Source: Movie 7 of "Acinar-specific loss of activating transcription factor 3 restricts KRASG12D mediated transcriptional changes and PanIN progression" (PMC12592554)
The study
The authors use mice in which tamoxifen switches on oncogenic KRAS G12D in pancreatic acinar cells, with or without ATF3, and compare isolated acinar cells, organoid lines and pancreatic tissue to test what ATF3 does within epithelial cells.

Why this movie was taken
It shows the organotypic culture, in which organoid-line cells (6000 per well) are seeded on a layer of Matrigel rather than inside a Matrigel dome. The cells are APK (Atf3-/- Ptf1a-creERT/+ KRAS G12D/+; germline loss of Atf3), from lines established from mouse pancreas two weeks after cerulein injury. A companion movie shows KRAS G12D cells that keep ATF3. Single panel, label-free transmitted-light greyscale imaging on an Incucyte S3; no fluorescent marker. Images about every 4 h according to the methods; printed clock runs from 0 d to 5 d. Scale bar 400 µm; field 1.75 x 1.29 mm.

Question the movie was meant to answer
How do KRAS G12D cells lacking ATF3 grow on Matrigel over five days, and what shapes and arrangements do they take?

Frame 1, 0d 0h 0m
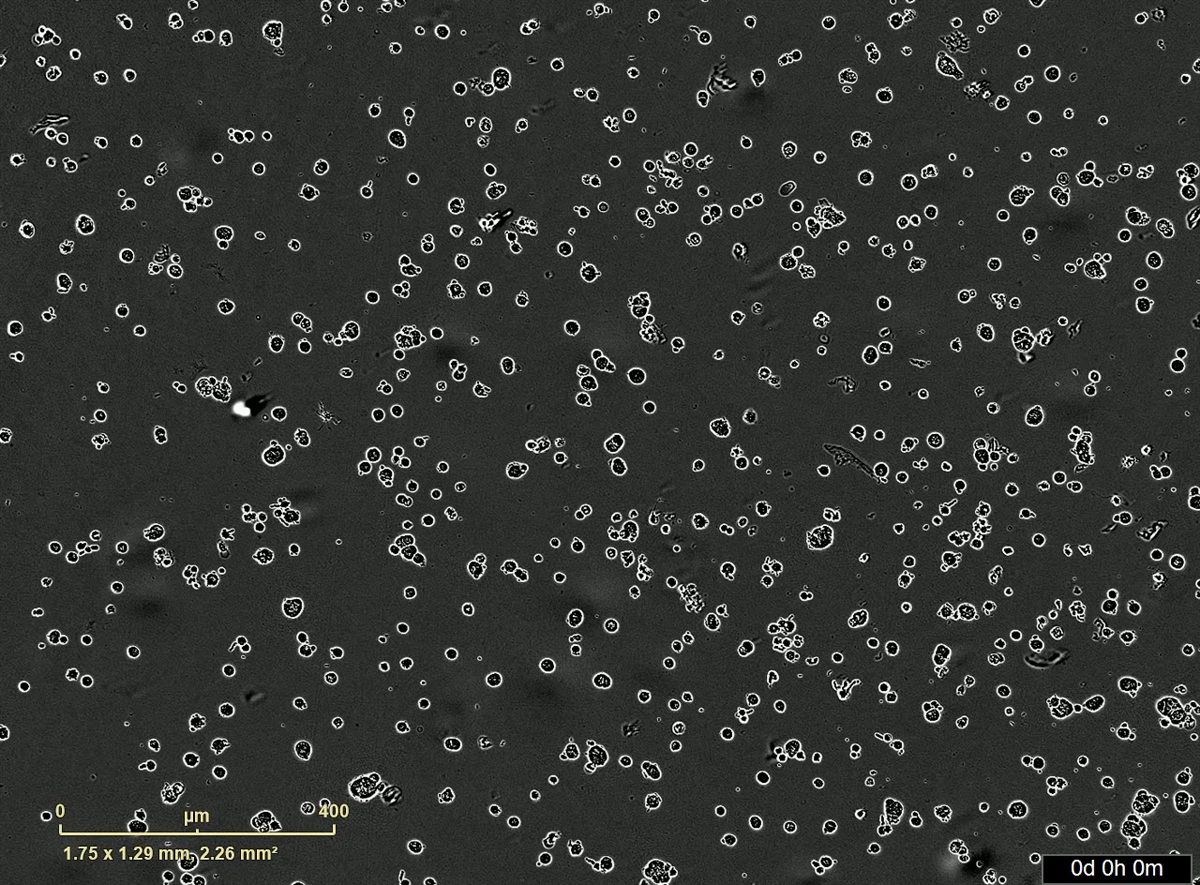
These are pancreatic epithelial cells of acinar origin, carrying KRAS G12D and lacking ATF3, and they have just been put on a soft layer of Matrigel. Oncogenic KRAS keeps growth signalling through ERK and PI3K switched on, and in other work it helps acinar cells give up enzyme secretion for a duct-like, proliferative state. ATF3 is a stress-induced transcription factor, one that injury such as cerulein pancreatitis normally raises. Matrigel supplies laminin and collagen IV, which epithelial cells bind through integrins. That contact tells them which side is basal, so that dividing cells can polarise into hollow spheres or, if they become motile, spread and join up. Because the culture is epithelial, the movie asks what these cells can build without ATF3 of their own.

At the start they have built almost nothing. Dissociation has left most as separate round cells, roughly 12 to 20 µm across, with smooth outlines and no protrusions, so they have probably not yet gripped the matrix. Scattered clumps up to about 40 µm are probably incompletely dissociated organoid fragments, which may have a head start because they keep their cell-cell junctions. Small irregular bodies are likely dead cells or debris, and without a viability marker I can't tell how many of the round cells will survive.

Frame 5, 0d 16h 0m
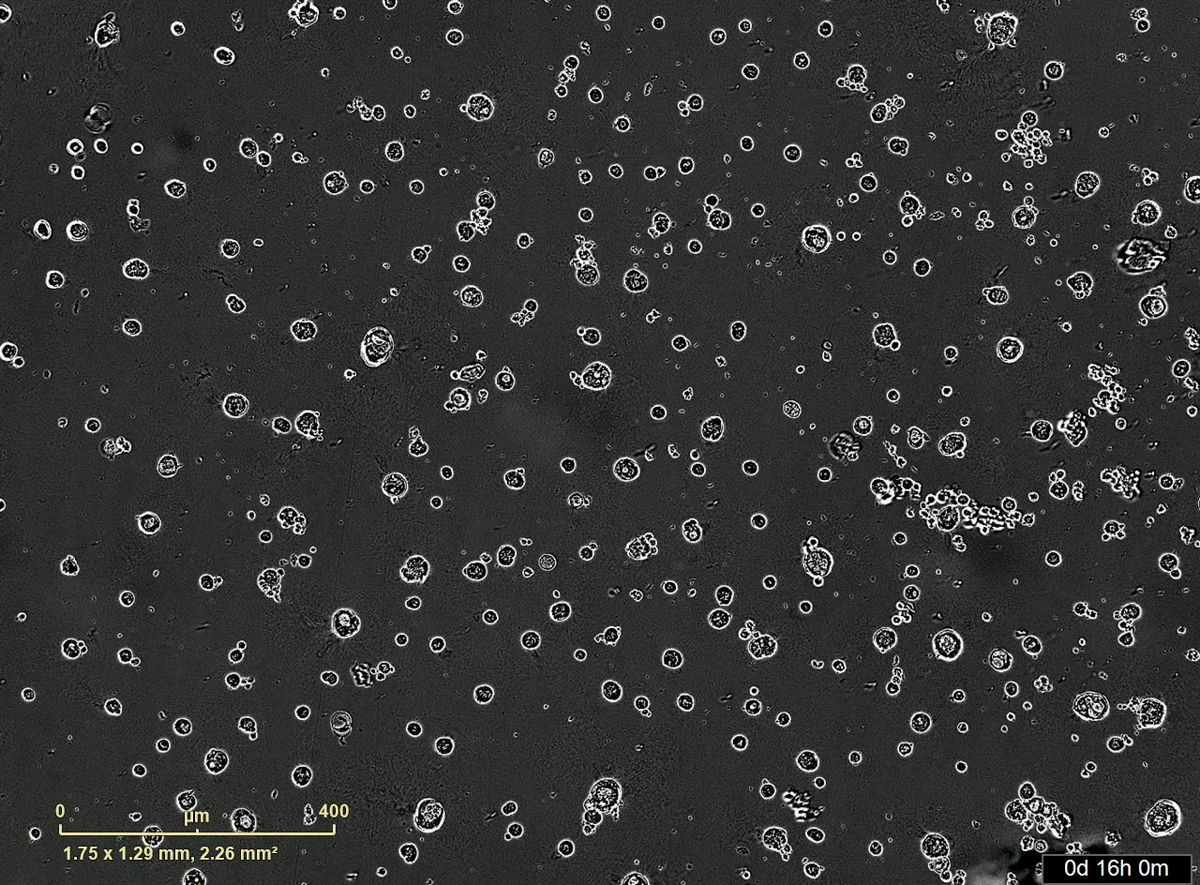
The cells are sorting into small, compact epithelial spheres, and some are probably already opening a lumen. There are fewer separate bodies, and the largest rounded ones now reach about 50 to 60 µm, with smooth rims and, in several, an inner ring or pale pocket, first clear at around 8 to 12 h. Sixteen hours allows perhaps one division, so proliferation alone can't explain this size. More likely, surviving fragments and touching cells seal their junctions and compact, then swell as duct-like cells pump ions inward and water follows. Without a polarity marker, those pockets could also be vacuoles.

Many bodies shift early but hold their places between 12 and 16 h, which suggests they have settled and gripped the Matrigel. Most singles remain round, without clear protrusions. Grape-like heaps of small bodies, often beside larger spheres, are probably loosely aggregated or dying cells. Faint lines radiate from a few clusters, possibly where cells are pulling on the gel.

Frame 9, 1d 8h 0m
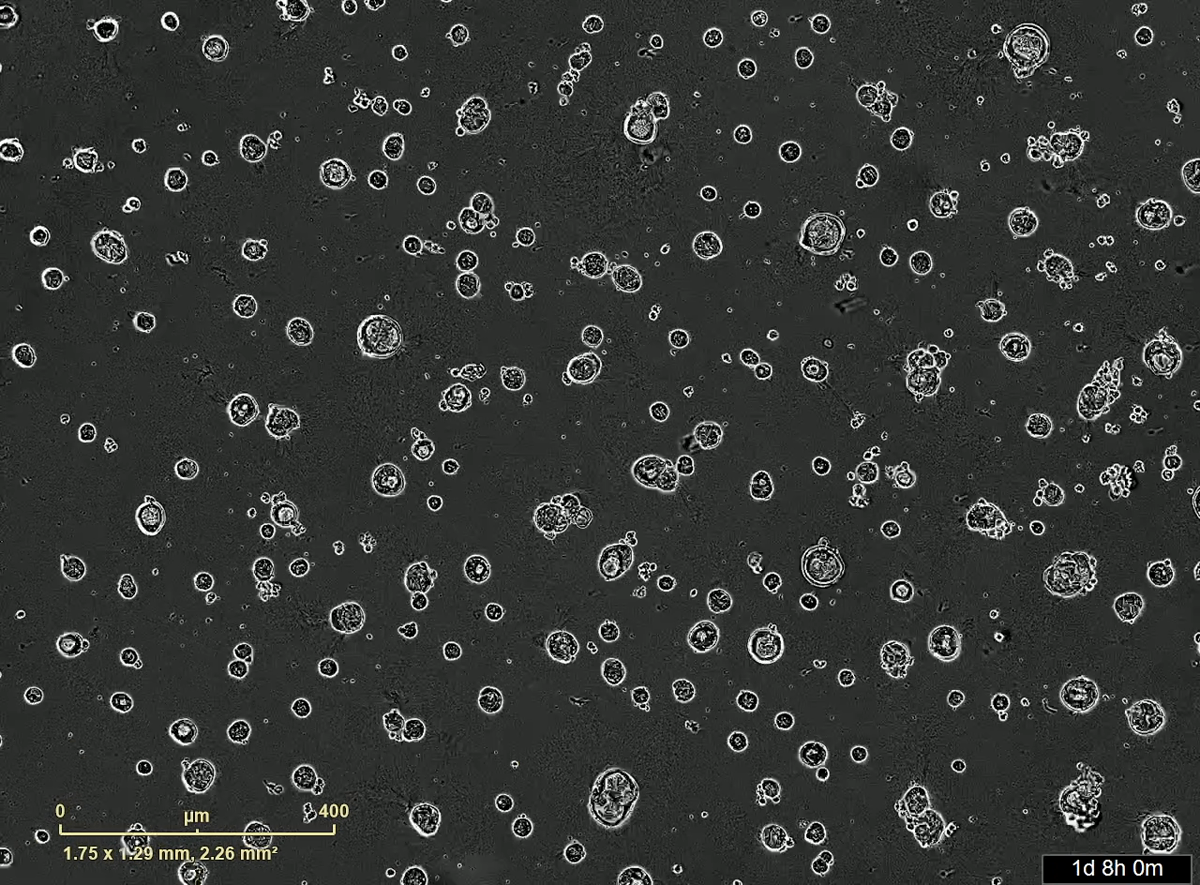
The spheres are now growing both by enlarging in place and by taking in neighbours, while staying rounded and epithelial. Several that hardly move over these 16 h swell steadily, the widest reaching about 70 to 90 µm, and many now show a smooth outer rim around a distinct inner contour. That fits a cell wall around a fluid-filled lumen, with division, driven by oncogenic KRAS, probably adding cells, though neither division nor a lumen is proven here.

Merging adds to this. One sphere shifts about 70 µm in the last 4 h and enlarges abruptly where a small body had sat, so it probably absorbed it. A long grape-like heap shrinks onto its sphere, so some bodies I called dying may have been living cells pulled in; others may have been lost.

Many small cells stay round and barely grow, perhaps quiescent or dying. A fine thread between one sphere and a nearby clump may be a protrusion or tensed matrix, but no network has formed.

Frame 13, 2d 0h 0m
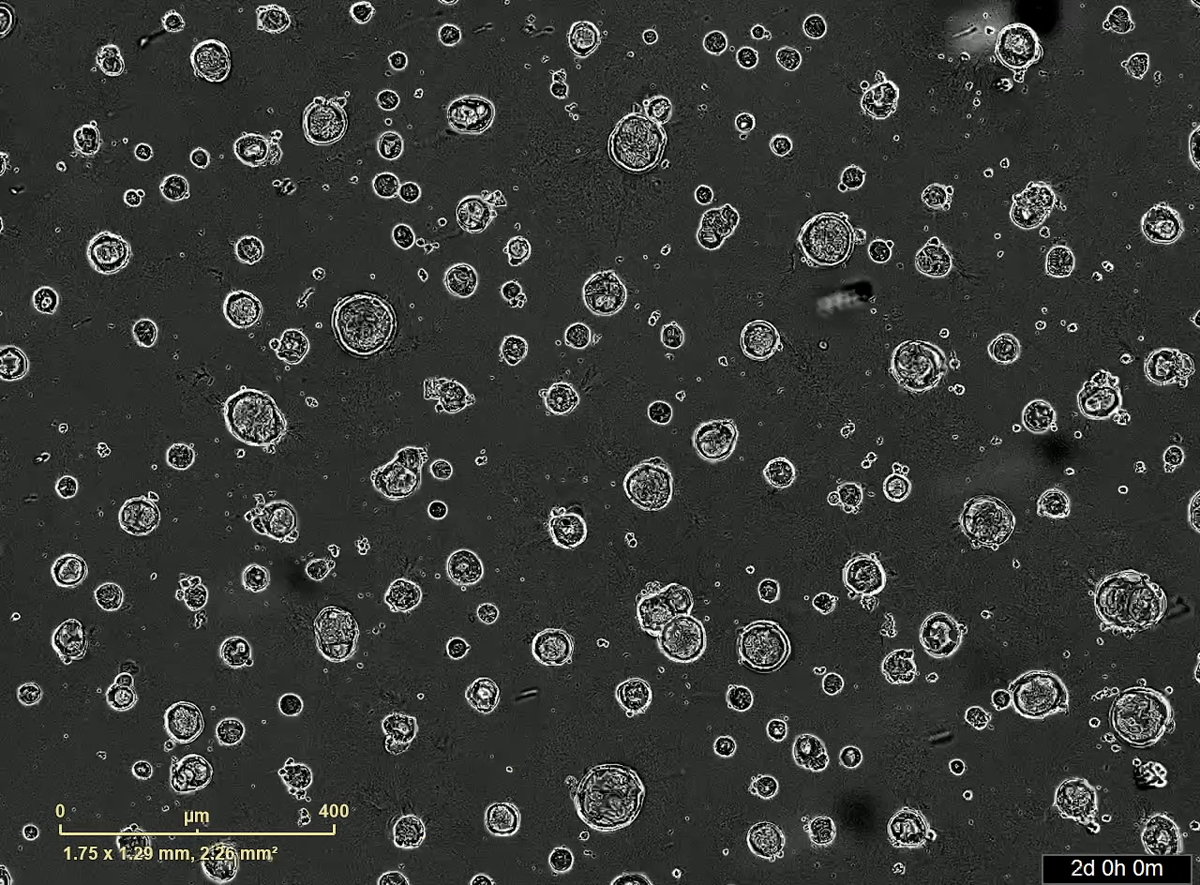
The cultures are consolidating into fewer, larger epithelial spheres, still without a network. Some grow on their own: one that barely moves and shows no obvious merger widens steadily from about 50 to 75 µm, roughly a threefold rise in volume. That is probably more than division alone gives in 16 h, so I suspect fluid is also stretching a lumen.

Others grow by coalescence. Two neighbouring spheres touch by 1d 16h and are one smooth body about 90 µm wide by 2d 0h, and a lobed cluster rounds into a single sphere, as if cell-cell adhesion and cortical tension were pulling the cells together. Elsewhere, touching spheres still keep a clear boundary, so contact doesn't guarantee quick fusion.

The sphere with the thread moved away from that clump toward a small pair, which vanished as it enlarged, so the thread wasn't drawing those two together. Another sphere swells, then shrinks beside shed material, perhaps a leaking lumen. Many small singles remain rounded.

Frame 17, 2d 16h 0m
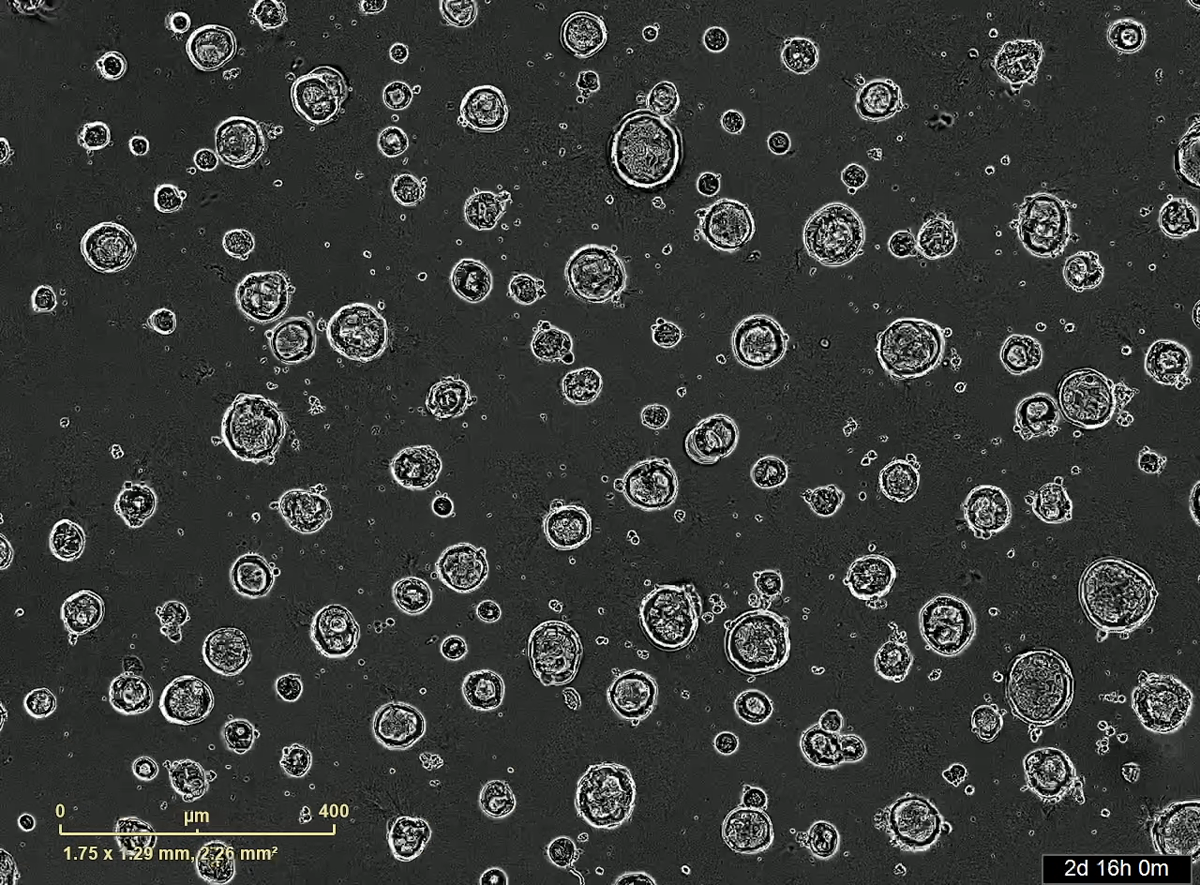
The epithelial spheres are still fusing, and some now swell and deflate, which strengthens the case for pressurised, fluid-filled lumens. One smooth sphere widened from about 90 to just over 100 µm by 2d 12h, then fell to about 86 µm within 4 h, a volume loss near 40%. Another shrank by 2d 8h and re-expanded by 2d 12h. Cell division can't reverse like that; more likely ion-driven fluid entry stretches the wall until junctions leak or cells contract, and then it reseals, though I can't see a rupture.

Fusion can be quick: two small spheres closed a gap, touched by 2d 8h, formed one body by 2d 12h and had rounded by 2d 16h. The touching spheres that had kept a boundary have fused too. Yet one sphere, now over 100 µm, still abuts a small neighbour without absorbing it, so adhesion and wall remodelling probably vary. The culture remains separate, rounded spheres, with no network.

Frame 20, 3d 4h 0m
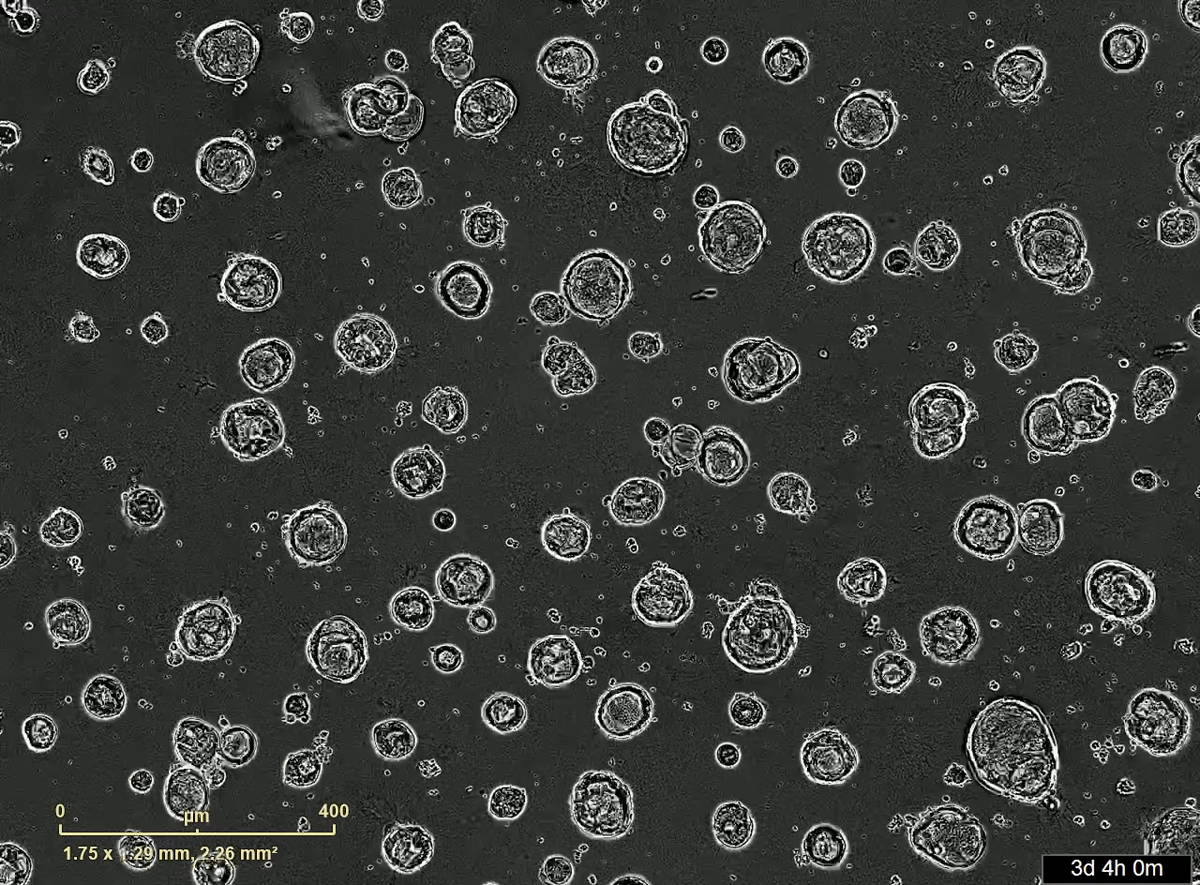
The epithelial spheres are fusing faster and among larger partners, by a visible sequence: approach, flattening against each other, then a shared outer rim before the wall between them disappears. In one pair both partners move: the smaller sphere shifts about 70 µm by 2d 20h without yet touching, then the larger one, about 105 µm wide, travels about 65 µm in 4 h to meet it. They touch by 3d 0h and share an outline by 3d 4h, though a partition remains. Another large sphere takes in a neighbour and probably a smaller one, making a body about 130 to 150 µm across with a remnant still inside. So joining the outer surfaces is the quick step, and remodelling the internal walls and joining lumens probably takes longer. The small neighbour I described as unabsorbed is now tucked into its host's outline.

The clearest collapse yet supports pressurised lumens: a sphere swells from about 113 to 124 µm by 3d 0h, then falls to roughly 95 µm, losing about half its volume in 4 h. Some overlapping rims may simply be spheres at different heights. Short chains of touching spheres appear, but no spreading network.

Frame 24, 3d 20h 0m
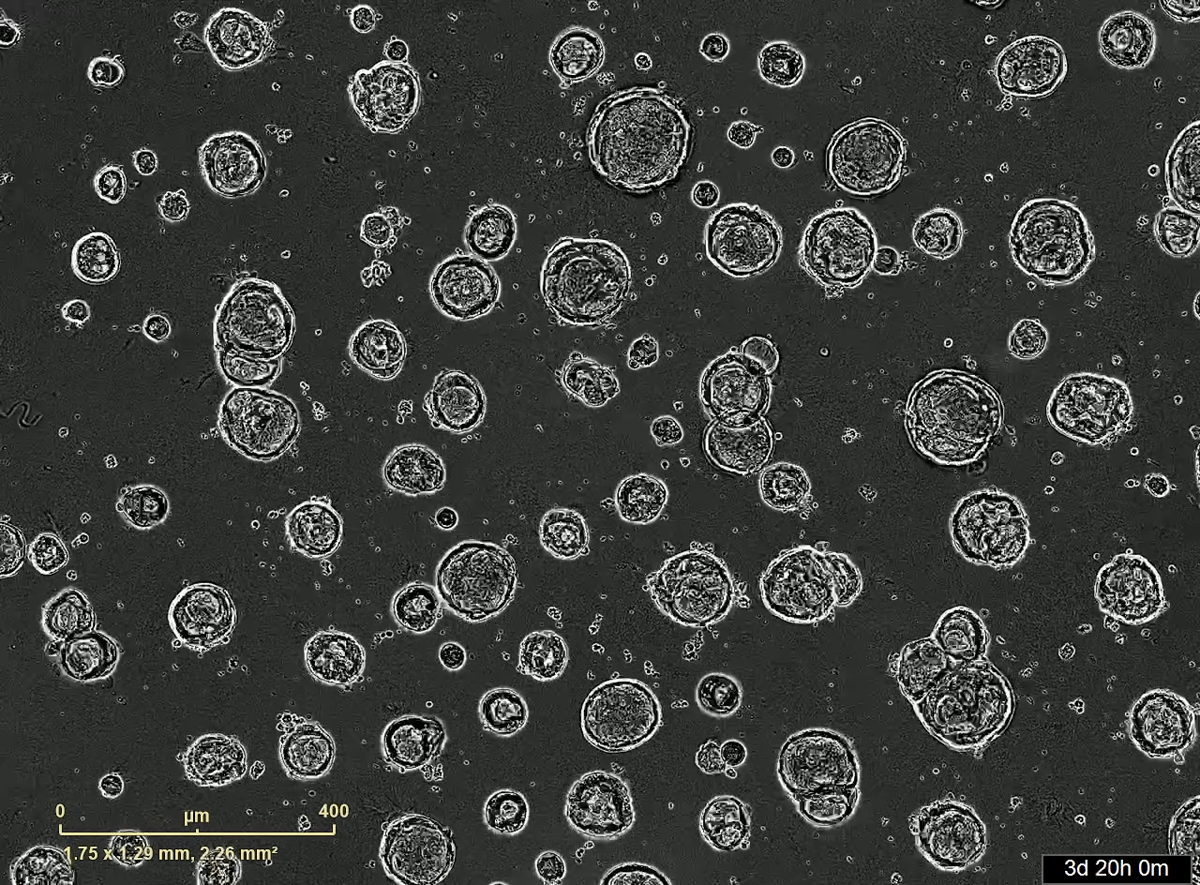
The epithelial spheres are consolidating into larger bodies, and short chains of touching spheres now look more like intermediates in fusion than the start of a network. One large sphere, about 140 µm wide, moves roughly 55 µm in the last 4 h to meet two smaller ones. All three flatten against each other, as expected when adhesion pulls deformable walls together.

A touching pair shows the whole sequence: a partition remains at 3d 12h, one outline about 130 µm wide encloses folded remnants by 3d 16h, then by 3d 20h the body rounds to about 110 µm. That is some 40% less volume, so fluid probably escapes while walls are rebuilt. A two-lobed body swells by 3d 8h, creases at 3d 12h and is round at about 140 µm by 3d 20h, consistent with slackening and reinflation.

Another sphere, after absorbing a small satellite, goes from about 120 to 150 µm, roughly doubling its volume. That is more than the satellite could add, so fluid entry and division probably supply the rest.

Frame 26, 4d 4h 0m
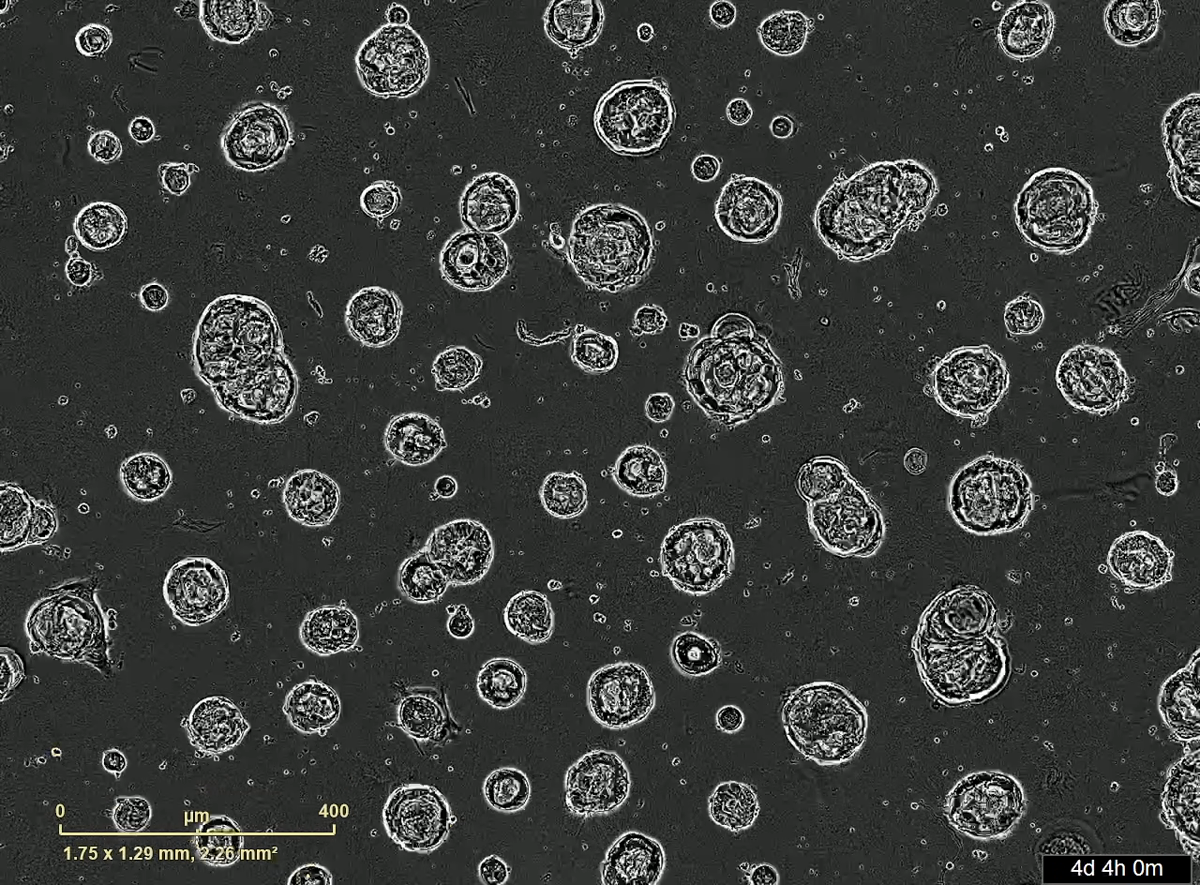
The epithelial spheres go on fusing, but now many also deflate together. One about 150 to 160 µm wide falls to roughly 115 µm between 4d 0h and 4d 4h, losing around 60% of its volume, and its interior looks folded. About half of the larger spheres I could follow narrow by more than 5%, against roughly one in six over the preceding intervals, which independent leaks wouldn't easily explain. The whole culture shifts by about 45 µm as streaks appear around it, and the companion culture jumps the same way at the same time. So the plate was probably handled, perhaps for a medium change, and that may have triggered the shared fluid loss. Earlier deflations were isolated.

Fusion continues regardless. One sphere travels about 70 µm to join three others by 4d 0h, and by 4d 4h the group is a single elongated body about 185 µm long. The three flattened spheres now share an outline around two main lobes, so internal walls still lag.

Two bodies acquire pointed corners and fibrous edges. One, a freshly fused pair, has a corner already at 4d 0h, so its spreading began before the disturbance. They may be gripping and pulling the gel, or sending out cells, but most of the culture remains rounded, with no network.

